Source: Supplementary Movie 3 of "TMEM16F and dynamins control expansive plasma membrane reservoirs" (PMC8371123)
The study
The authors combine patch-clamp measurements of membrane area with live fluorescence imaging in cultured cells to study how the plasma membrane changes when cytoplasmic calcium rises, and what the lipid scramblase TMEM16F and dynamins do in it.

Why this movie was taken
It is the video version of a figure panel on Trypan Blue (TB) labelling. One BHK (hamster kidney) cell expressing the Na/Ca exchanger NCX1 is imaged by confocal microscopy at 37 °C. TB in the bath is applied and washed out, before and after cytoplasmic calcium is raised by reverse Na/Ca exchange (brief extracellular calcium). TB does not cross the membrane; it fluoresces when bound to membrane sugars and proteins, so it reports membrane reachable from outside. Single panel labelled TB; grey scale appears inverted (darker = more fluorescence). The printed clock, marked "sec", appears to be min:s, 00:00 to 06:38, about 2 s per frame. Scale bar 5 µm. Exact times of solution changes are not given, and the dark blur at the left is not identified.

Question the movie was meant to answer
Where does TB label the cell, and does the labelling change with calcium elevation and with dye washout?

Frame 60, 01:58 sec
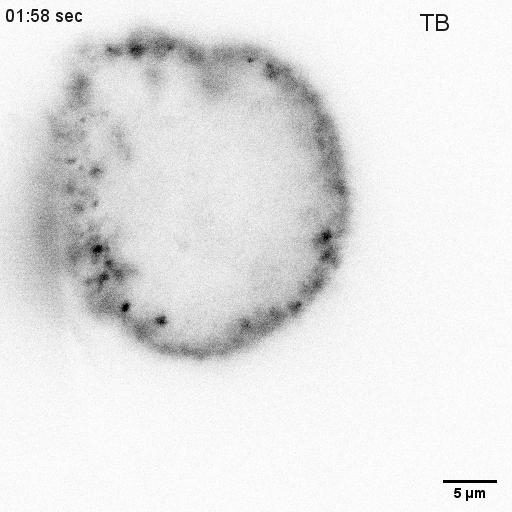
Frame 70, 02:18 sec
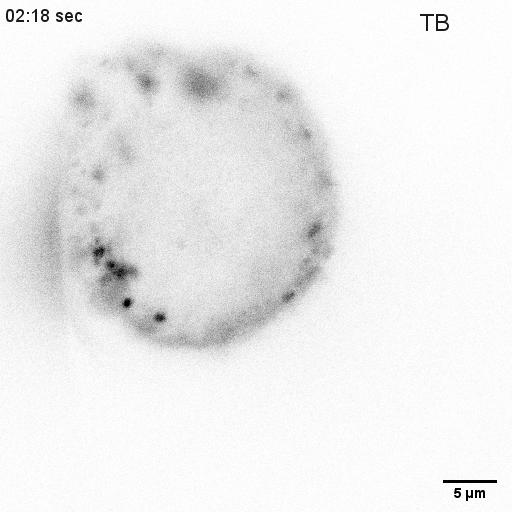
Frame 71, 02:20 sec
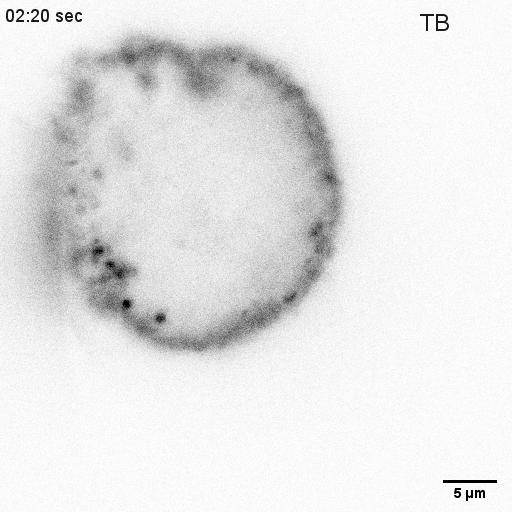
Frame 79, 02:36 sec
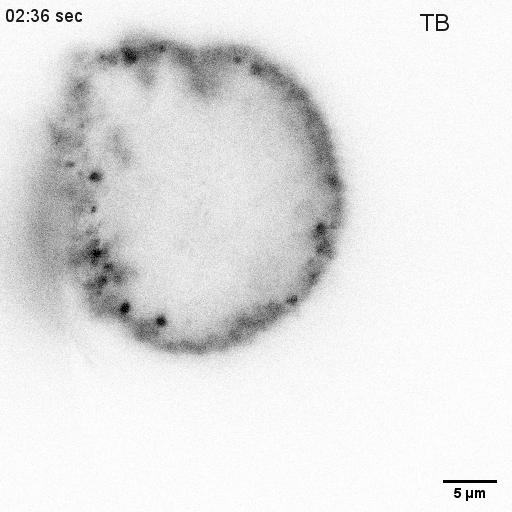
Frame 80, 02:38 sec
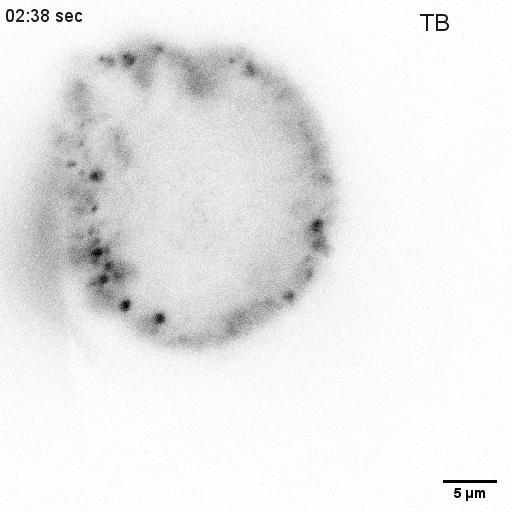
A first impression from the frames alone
After calcium the interior gains TB signal with each dye exposure and keeps most of it on washout. Seen: before calcium, three to four TB exposures hardly change the cell centre. With calcium it rises by about half (notes), rises again in the exposures at 02:20-02:36, 03:36-03:48 and 05:56-06:16, and keeps most of each gain when the rim empties. It ends near twice its starting level. Stray light from the rim should leave with the rim, so retained interior dye is likely. Established: TB is treated as membrane-impermeant but can pass through some large pores. Inference: calcium may leave a small, lasting permeability to TB (a pore, or leak through the scrambled membrane), or start fine endocytosis that continues minutes after calcium is removed. Either would qualify the use of TB purely as a marker of outside-accessible membrane in this protocol.

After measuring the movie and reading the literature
Cell interior keeps dye after a calcium pulse
In the one cell filmed this way, the middle gained Trypan Blue signal during each dye exposure after a calcium pulse and kept most of it when the dye was washed away; a second cell gave a mixed result, and the cause was not tested.

What would decide this finding is missing: there is no z-stack, no conductance record, no equal-exposure control without calcium, and no TMEM16F-null cell for this movie. The rise is seen in one cell; a leak is inferred; its cause is untested.

Trypan Blue (TB) marks membrane reachable from outside. In this cell the centre was unchanged by two exposures before calcium (-0.24, +0.17 units), but gained in all four exposures during or after the pulse: +54%, +11.5%, +14% and +42%, bath subtracted. It ended at 2.1 times its pre-calcium dye-free level. Bath steps were constant, so dye level and gain did not drift. At each washout the centre keeps most of its gain, then declines slowly. The observation is confirmed.

Stray rim light is too weak: in the last washout the peak rim fell from 126 to 58 while two central patches kept their roughly 10 units. That gain is nearly flat from 80 to 140 pixels deep, and granules stayed in register. This favours dye spread through the interior. Against it, absolute graininess also rose after calcium, although not relative to brightness, so fine vesicles are possible. The first gain falls steeply with depth and is probably mostly newly opened membrane. Dye-free rim and puncta also stay raised. Slowly washing membrane out of the section is a serious rival.

Other cells do not settle it. In Movie 7, the one testable comparison, the nucleus gains nothing (-2.5% then -13%), and cytoplasm is mixed: two of three patches gain 10-27%, partly lost within seconds, and one does not. TB was absent there during calcium and only one later exposure was washed out. K7r in Movie 2 leaves no lasting gain. Supplementary Figure 8A does plot slow, incomplete TB washout after calcium in two further BHK cells, without saying where in the cell; Supplementary Figure 7H shows residual puncta but no obviously darker interior. So the paper partly shows the retained signal, and its text stresses rapid wash-off.

I put a leak in this one patched cell at 48%, and a calcium- or scramblase-opened pore at about 8%. Uptake speeds up minutes after calcium is gone, which fits a failing cell. I withdraw entry from the pipette side: gain is raised at both edges. TB entry through pores in living cells is known, and scrambling has been found to keep impermeant probes out. What remains new is a caveat about one example cell.

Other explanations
1. Slowly washing surface membrane or deep narrow-necked compartments above or below the section: 30%. For: dye-free rim and puncta also stay raised after Ca (rim peak 27 -> 42-71); first gain is steep with depth; Supp. Fig. 8A slow washout; decline between exposures. Against: flat interior gain and essentially no fast loss at the centre in the last exposure while the rim halves.
2. Fine endocytosis (MEND known in this line): 12%. For: rise in absolute spot SD; unresolved vesicles look smooth. Against: no rise relative to mean, near-uniform gain.
3. Lateral rim glare: 4%. Coupling 0.06 gives about 1 unit of 10-11.
4. Shrinkage, focus, gain drift, autofluorescence: 4%. Increments are locked to dye; bath levels constant; but the cell does shrink and move.
5. Other or mixed: 2%.
A specific Ca- or scramblase-opened large pore is about 8%, inside the 48%.

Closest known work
Nearest opened: PMC3167804 (passages): TB enters living macrophages through toxin pores. Same: TB in living cells through a leaky membrane. What is left as new: only the setting (one BHK-NCX1 cell, after a Ca pulse), cause unknown.
PMC13696883 (opened, passages): scrambling alters hydrophobic dye permeation but excludes propidium iodide and dextran; speaks against a scrambling leak. TB not found in it.
PMC6345885 (opened, passages): Jurkat conductance rises transiently with expansion; FM4-64 fully reverses on washout; speaks against general retention.
PMC3839538 (opened, passages): massive endocytosis after Ca in NCX1 BHK cells; the endocytic rival.
PMC7948979 and PMC5624784 (abstracts only): Ca-stimulated Hoechst 33258 uptake; P2X7 dye pore.
PMC8371123 source (opened): Supp. Fig. 8A slow TB washout after Ca.

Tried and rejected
Rim glare alone (rms 5.0 against 1.0). Bath or gain drift and saturation. Focus jump across the last exposure (earlier exposures not tested this way). Entry from the pipette side: suggested by a check, not upheld by a check, withdrawn. My earlier statement that Movie 7 shows no gain was too strong; remeasured with bath subtraction, it is mixed. Depth profile in a check used a wandering mask and serves only for approximate rim values. The exposure-4 edge profile is distorted by shrinkage. The nucleus could not be segmented in the main movie, so nuclear entry is not claimed.

